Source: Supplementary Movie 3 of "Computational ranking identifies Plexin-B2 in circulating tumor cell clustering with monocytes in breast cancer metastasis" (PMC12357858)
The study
The authors examine the transmembrane protein Plexin-B2 (gene PLXNB2) in breast cancer cells. They lower or remove it in cell lines and patient-derived tumour cells and follow the cells' behaviour in culture, in blood and in mice.

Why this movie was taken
It is the control condition of a tumour cell clustering assay. Human triple-negative breast cancer cells (MDA-MB-231) were transfected with non-targeting control siRNA (siCon); companion movies show cells given PLXNB2 siRNAs. Cells were trypsinised to a single-cell suspension, and the assay protocol plates 20,000 per well in 96-well plates coated with PolyHema. Imaging was in an IncuCyte live-cell imager. One panel, green fluorescence: tumour cells are green, probably from the Luc2-eGFP (L2G) label used elsewhere in the paper, though this is not stated for this movie. No clock is printed; the protocol monitors wells for up to 24 h, but this movie's frame interval and length are not given. Scale bar 300 µm; field 1.70 x 1.27 mm.

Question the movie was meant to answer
How are control tumour cells distributed in suspension over time, and does their grouping change?

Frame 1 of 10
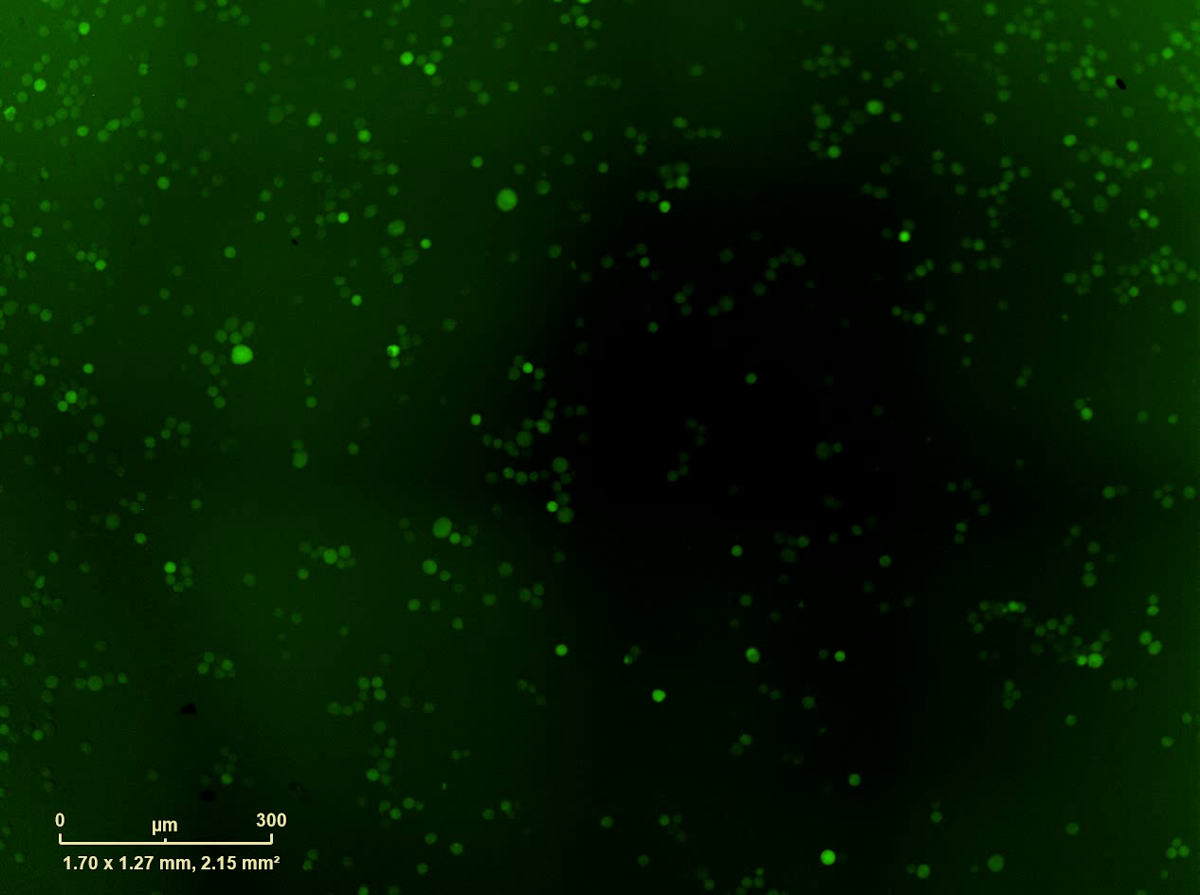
These are triple-negative breast cancer cells deprived of a surface to grip, so their main option for lasting contact is each other. PolyHema blocks matrix attachment and integrin-based spreading, leaving cells rounded on the well floor. Trypsin has separated them and probably trimmed some surface adhesion proteins, which the cells must replace. MDA-MB-231 cells are mesenchymal-like, with little E-cadherin; in other work, their clustering has relied on molecules such as CD44 and ICAM1. Plexin-B2, a transmembrane semaphorin receptor, is the candidate under study. Non-targeting siRNA should leave its expression intact, so this well shows baseline clustering. The question matters because clustered circulating tumour cells generally seed metastases more efficiently than single ones.

At the start, the suspension is largely dispersed: most cells are separate spheres about 15 µm across, without protrusions, as expected of unattached cells. Pairs, short chains and loose groups of several cells already exist, but individual outlines remain distinct. These may be early adhesions, incomplete dissociation or cells that simply settled together; one frame cannot tell. Brightness varies between cells, probably reflecting reporter expression, and a few cells reach roughly 30 µm, possibly polyploid. The dark central zone is uneven background, so faintness there does not imply loss of cells.

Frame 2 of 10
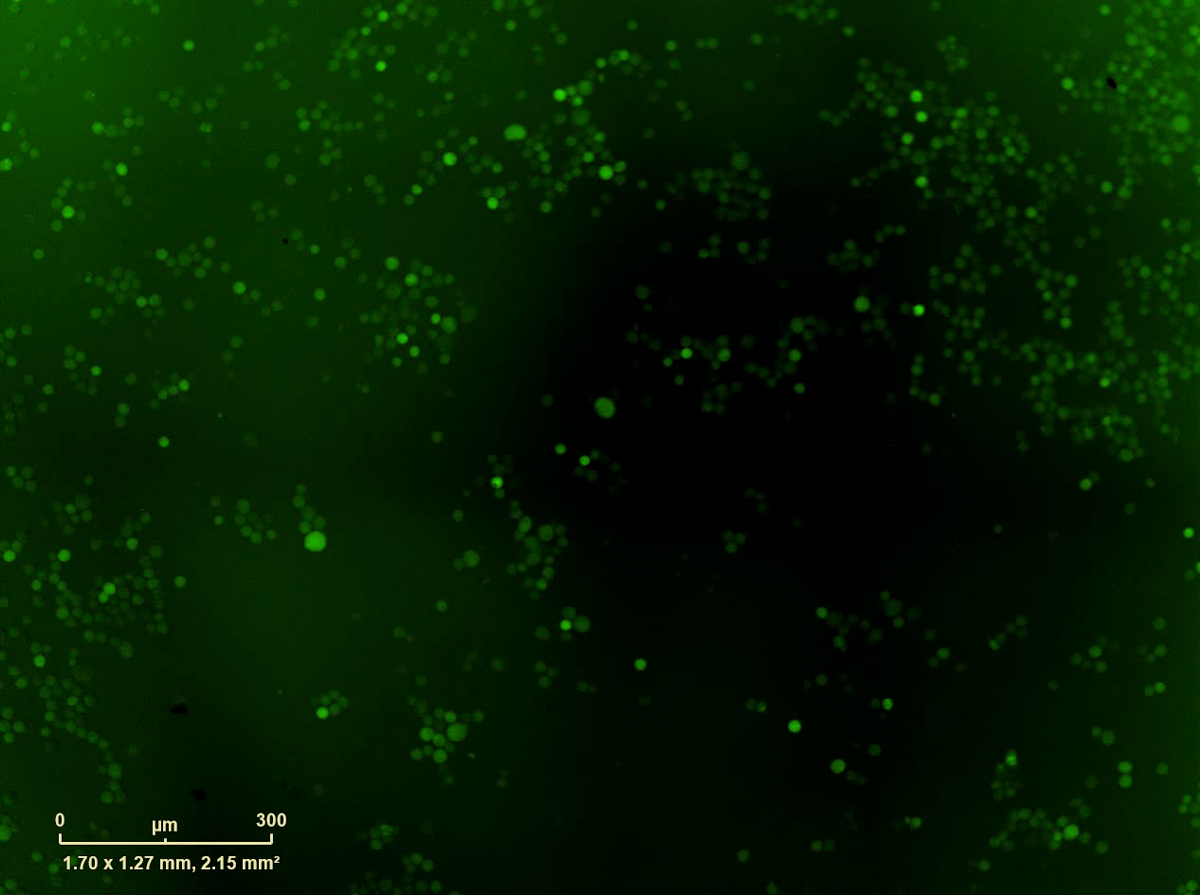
The cells are being gathered by bulk movement more than by their own migration. The largest, brightest cell and its few small neighbours appear to have been carried roughly 280 µm, and another giant cell probably moved about 330 µm in a similar direction, while fixed specks on the well barely shifted. Rounded cells without a substrate have no traction for such travel, so convection or settling fluid on the non-adhesive floor probably carries them.

The transport brings more cells into the field and raises the encounter rate: many isolated cells have given way to loose, one-cell-thick rafts, with crowded sheets on one side and emptier areas between. Each cell remains a distinct sphere with no flattened contacts, so these are early, weak associations at most, without compaction. The large cell keeping close neighbours after its journey fits adhesion, but shared flow could also explain it. Any Plexin-B2 contribution cannot be read from this control well alone.

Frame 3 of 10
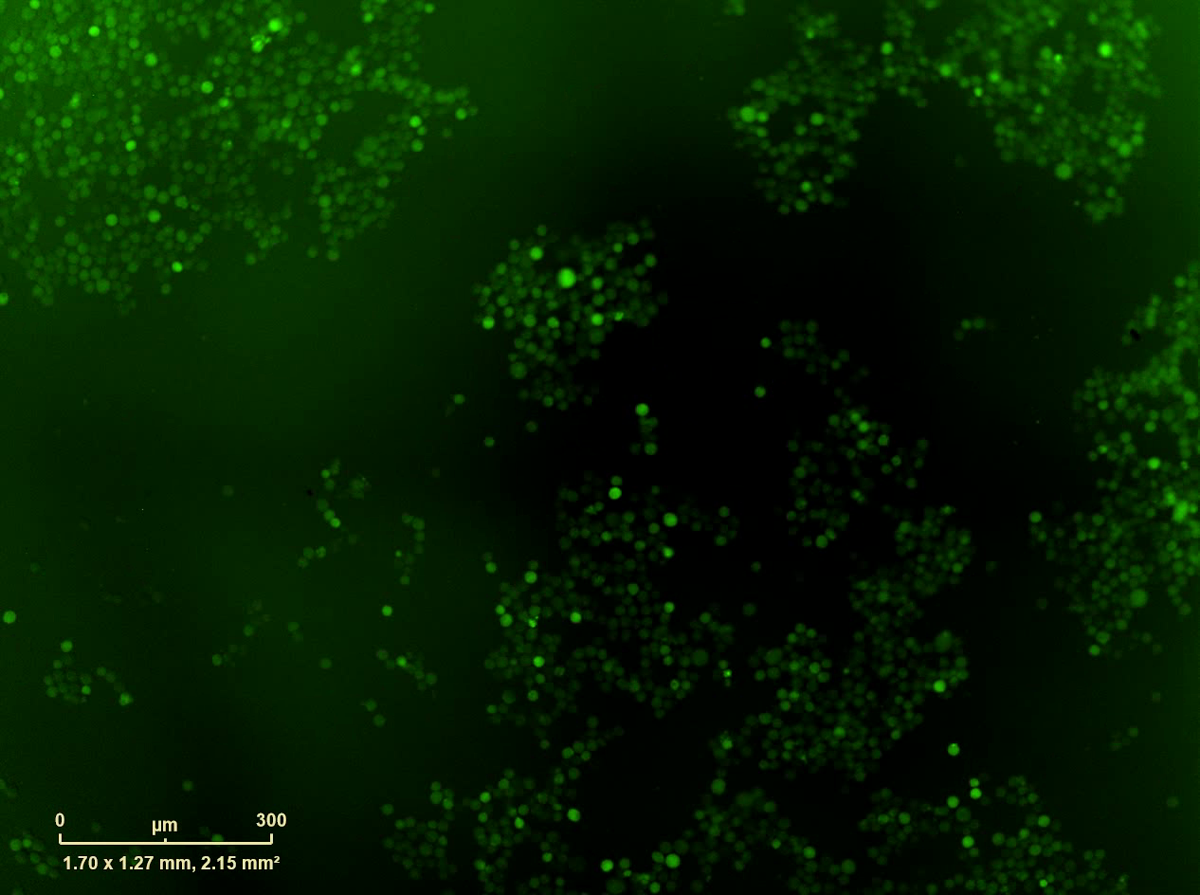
The tumour cells have moved from scattered small groups into broad rafts of tens to hundreds, leaving cleared floor between them and few singles. The field also holds clearly more cells, which transport from elsewhere in the well explains better than division: MDA-MB-231 cells typically take more than a day to double. Neighbourhoods have been rearranged too much to follow most cells, so this frame cannot show whether the earlier small groups survived and merged.

The well-defined raft edges and scarcity of strays suggest that many cells now stay together after colliding, perhaps as they restore surface adhesion proteins lost to trypsin. Flow sweeping loose cells into the same places could produce a similar pattern. Adhesion still looks too weak to overcome the cortical tension that keeps each cell round: rafts are mostly one cell thick, with gaps and irregular borders, and spheres remain distinct. This is aggregation without compaction.

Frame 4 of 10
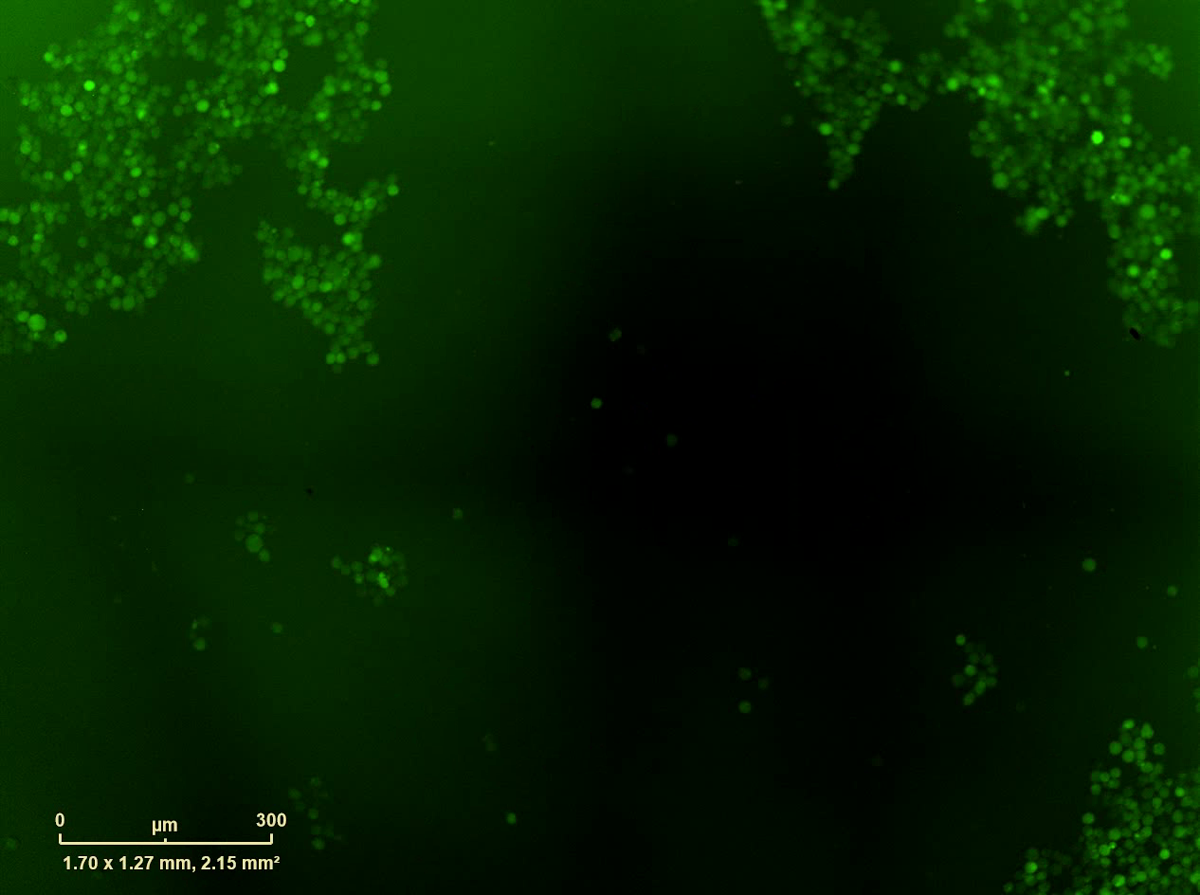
The tumour cells are now holding together as cohesive sheets. The two-lobed raft on the right probably kept its identity: the cells bridging its lobes, a large cell and a small tip below it are still recognisable. Its lobe tips, though, have drawn from roughly 420 to 280 µm apart, and a neighbouring group has joined alongside. Cells there overlap and blur, as if packing closer and starting to pile up. Shape retention with shrinking gaps fits adhesions that survive and multiply, and argues against flow alone, although flow could still push cells together. Actomyosin contractility, which Plexin-B2 regulates in human embryonic stem cells (PMC8517024), could help draw contacts tight, but this is a guess.

Most of the central and lower rafts have left their earlier positions, leaving a few singles and small clusters, while a fixed speck stays put. One loose raft of roughly a hundred cells still reaches into the field at its lower right corner; whether it is a displaced older raft or a new arrival cannot be told. Whole groups were probably carried away or into larger aggregates, so fewer visible cells need not mean death. Most cells remain round, so compaction is only beginning.

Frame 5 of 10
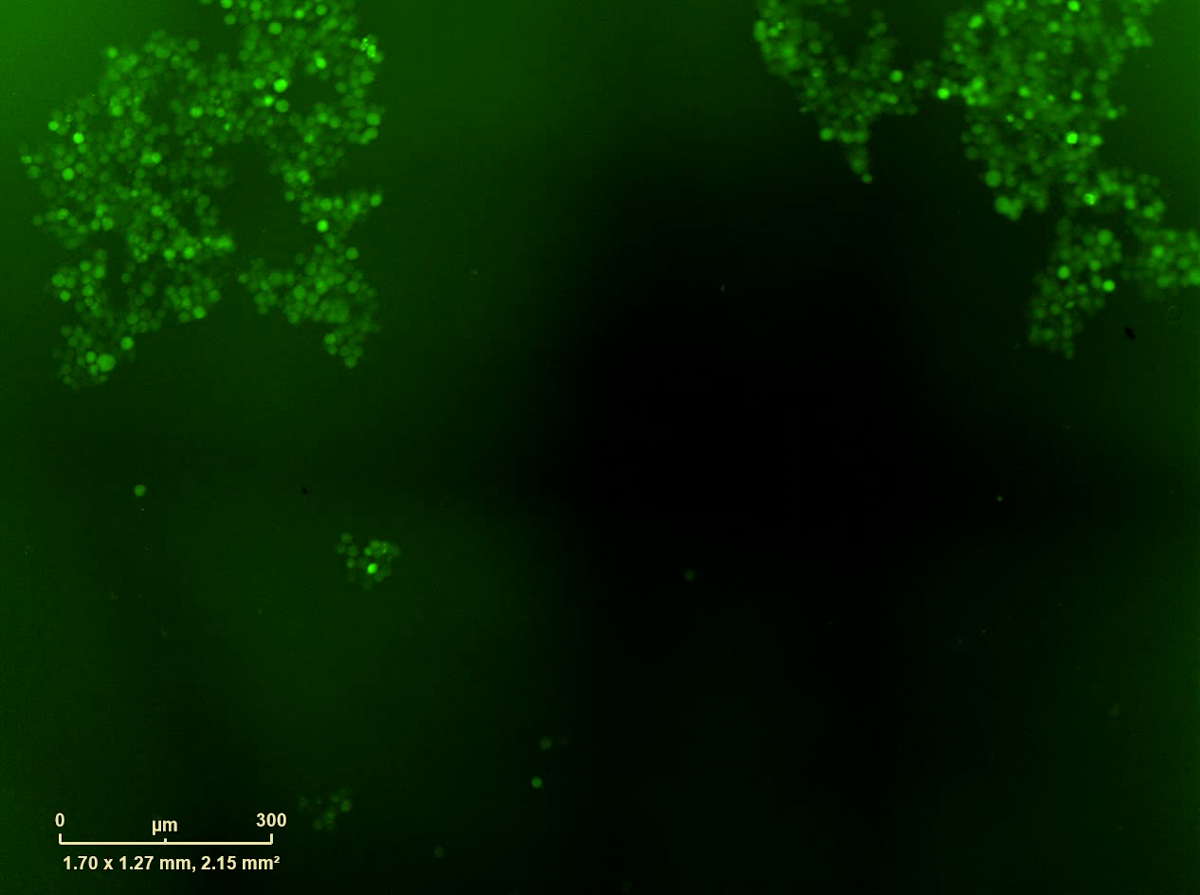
The sheets are now behaving like soft, adhesive material: they shrink inward and hinge without shedding single cells. The left raft pulled its outer side in while its inner edge held nearly still. Its big lower cell moved about 110 µm toward the raft's interior, and its two lower lobes came from roughly 475 to 350 µm apart, narrowing the cleft. Inward movement from one side is hard to explain by uniform drift, so new contacts, perhaps tightened by cortical actomyosin, are probably reducing the sheet's free edge; uneven flow could also compress it.

In the right raft, the lower lobe swung toward the cleared floor by about 20–35°, with three recognisable cells keeping their approximate arrangement. A gap opened at its neck, so contacts there seem weaker than within the lobe, and the sheet can still rearrange or tear.

Most stray cells and the loose raft at the field's corner have left view, while two small clusters persist near their earlier positions. The brighter one looks slightly tighter, its long axis falling from about 108 to 92 µm. Whether the others joined rafts or drifted away is unresolved. Rounded outlines show that compaction remains partial.

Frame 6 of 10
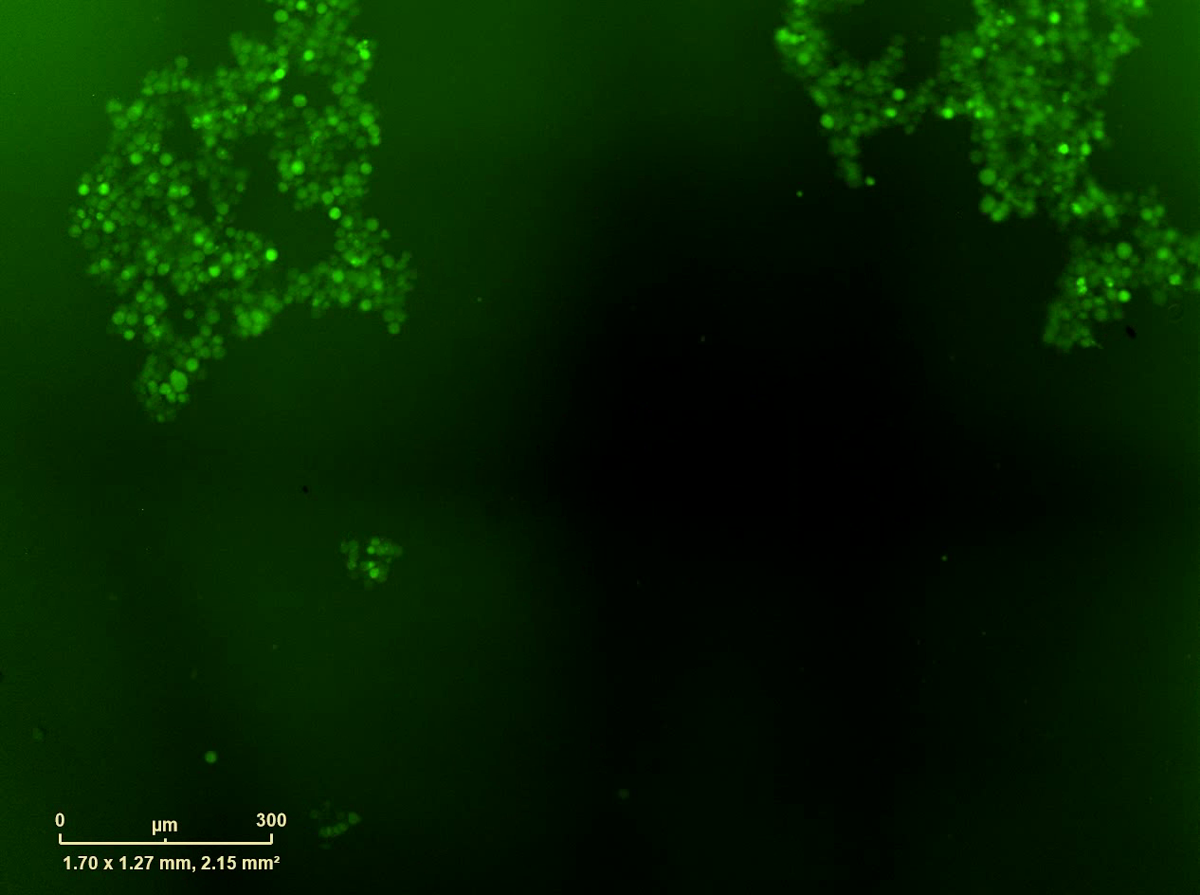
The left sheet is making new internal contacts: its two lower lobes, separated by an open cleft in the last frame, now meet in a bridge of cells that encloses the cleft as a hole. Adhesive cells that collide can join margins this way, and fewer exposed edges then remain. The sheet is tightening only modestly, though, from about 505 to 480 µm across.

Much of the motion is turning rather than contraction. The giant lower cell was carried about 100 µm and kept its neighbours, while the other lobe's tip swung outward and upward, so the inward pulling I described earlier may partly have been rotation. Small pores also opened within the sheet, so its contacts can still give way.

The right raft narrowed slightly and kept its recognisable cells in order. A small cluster stayed almost in place, which argues against uniform drift but not against uneven flow. Outlines remain round, so strong cell–cell flattening has not begun.

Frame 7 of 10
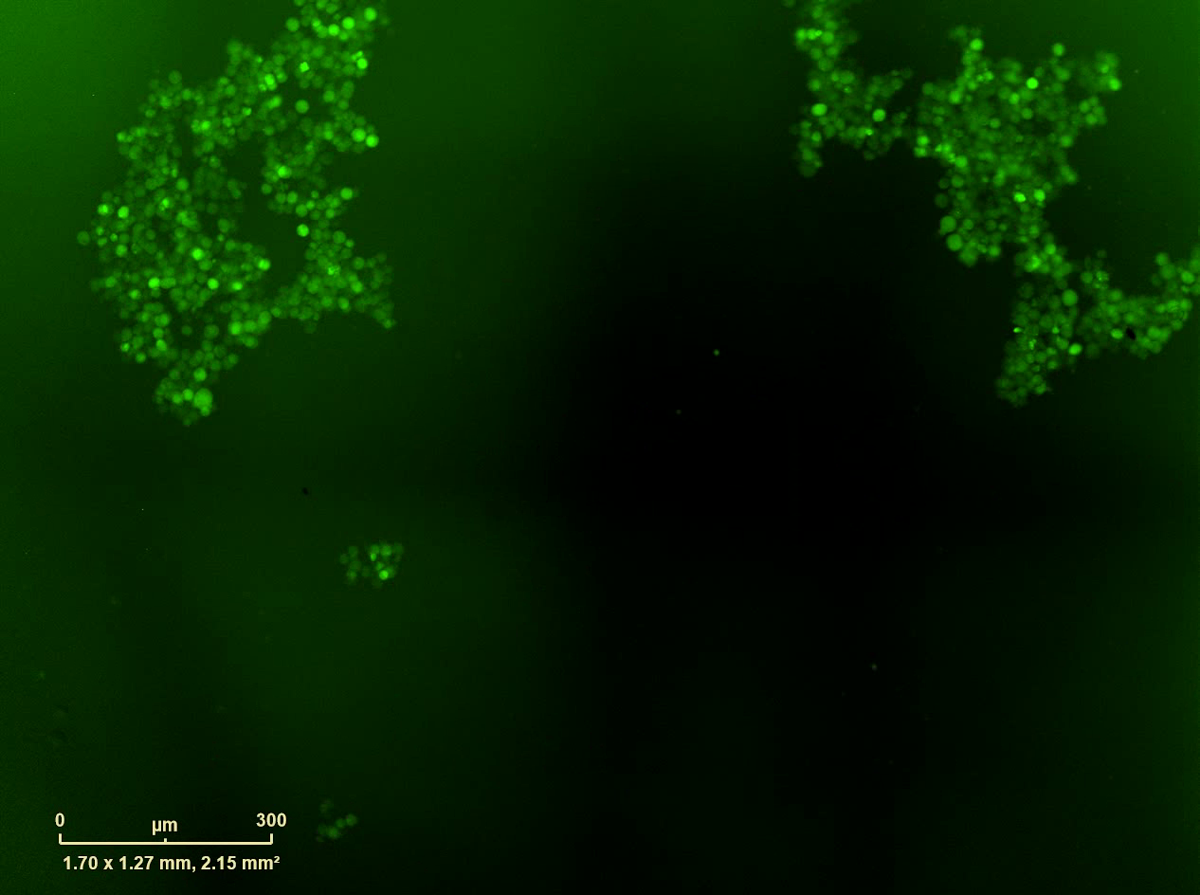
The two sheets now behave differently: the left one contracts, while much of the right one travels as a connected body. In the left sheet, the outer margin and giant lower cell move inward as the opposite lobe tip moves slightly back toward them. The width falls from about 490 to 445 µm, and the bridge around the hole survives. This convergence fits strengthening contacts and perhaps cortical actomyosin tension better than rotation alone, although uneven flow remains possible.

The main right raft slides roughly 80–100 µm across the floor, past a fixed dark speck. Its large cells and bright pair keep nearly the same spacing, so their contacts withstand transport. The neighbouring upper lobe instead turns about 30° and its neck thins or parts, while a cleft opens between the lower branches, showing that narrow junctions are weak points.

Cell outlines are sharper here, so focus may have exaggerated the piling up I inferred in frame 4. The spheres show little flattening, and compaction remains limited.

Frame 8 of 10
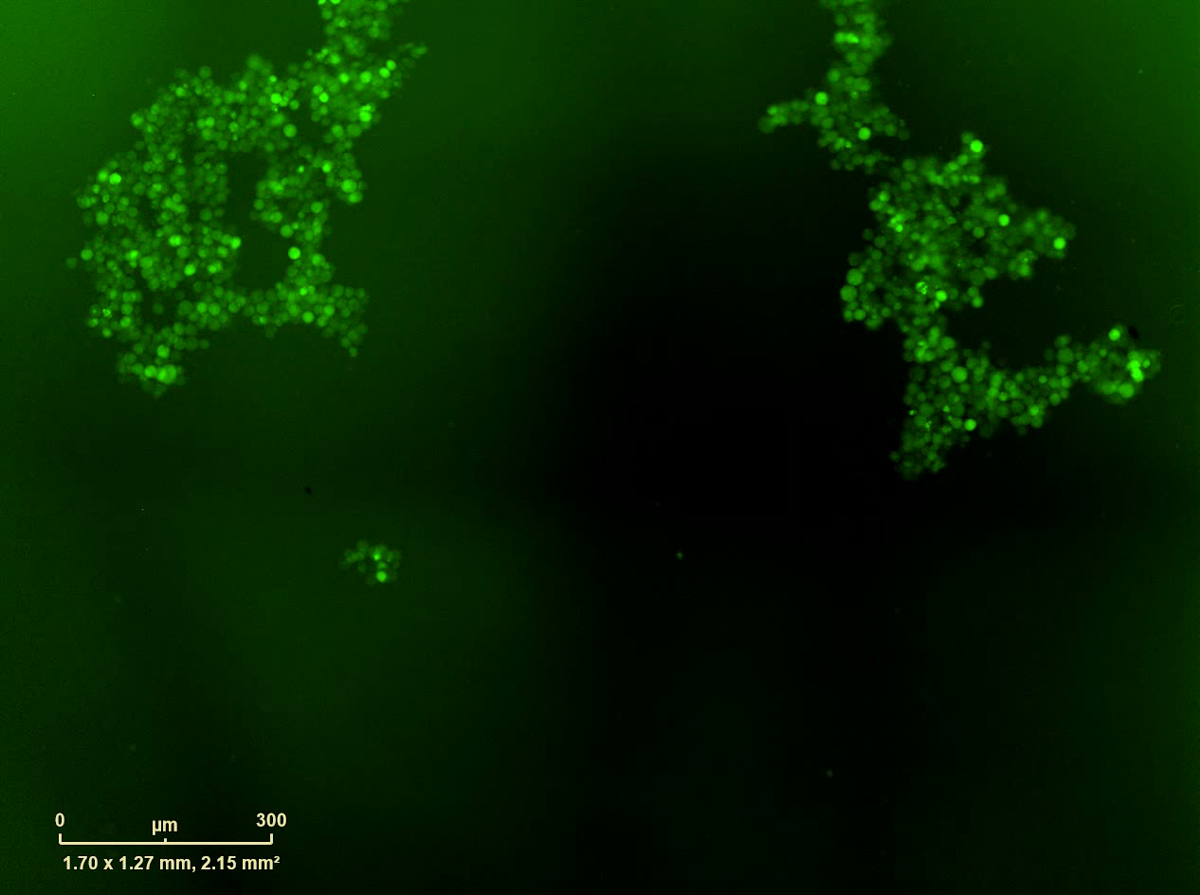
The right raft is being carried farther while it bends at its neck, so its contacts survive transport yet still let parts pivot. Its lower lobe slides roughly 180 µm with recognisable cells keeping their spacing and orientation, whereas the upper body turns about 35°. The cleft that opened between the lower branches has closed into continuous cell contact: these cells probably re-adhere when pushed together, so a gap is not necessarily a lasting break. The neighbouring upper lobe swings by a similar angle but travels little, leaving only a narrow, possibly broken, link.

The left sheet turns about 14° in the same sense, so swirling fluid may be moving both aggregates. Turning alone cannot shrink a sheet, though, and this one also loses about 9% of its footprint, mostly along one axis, while keeping its enclosed hole. Contraction therefore seems to continue alongside the rotation, although uneven flow could still compress the sheet. Of the two small clusters away from the sheets, one barely moves and looks slightly tighter, while the fainter one has left view. Most cells remain round, so adhesion resists separation without yet producing compact spheroids.

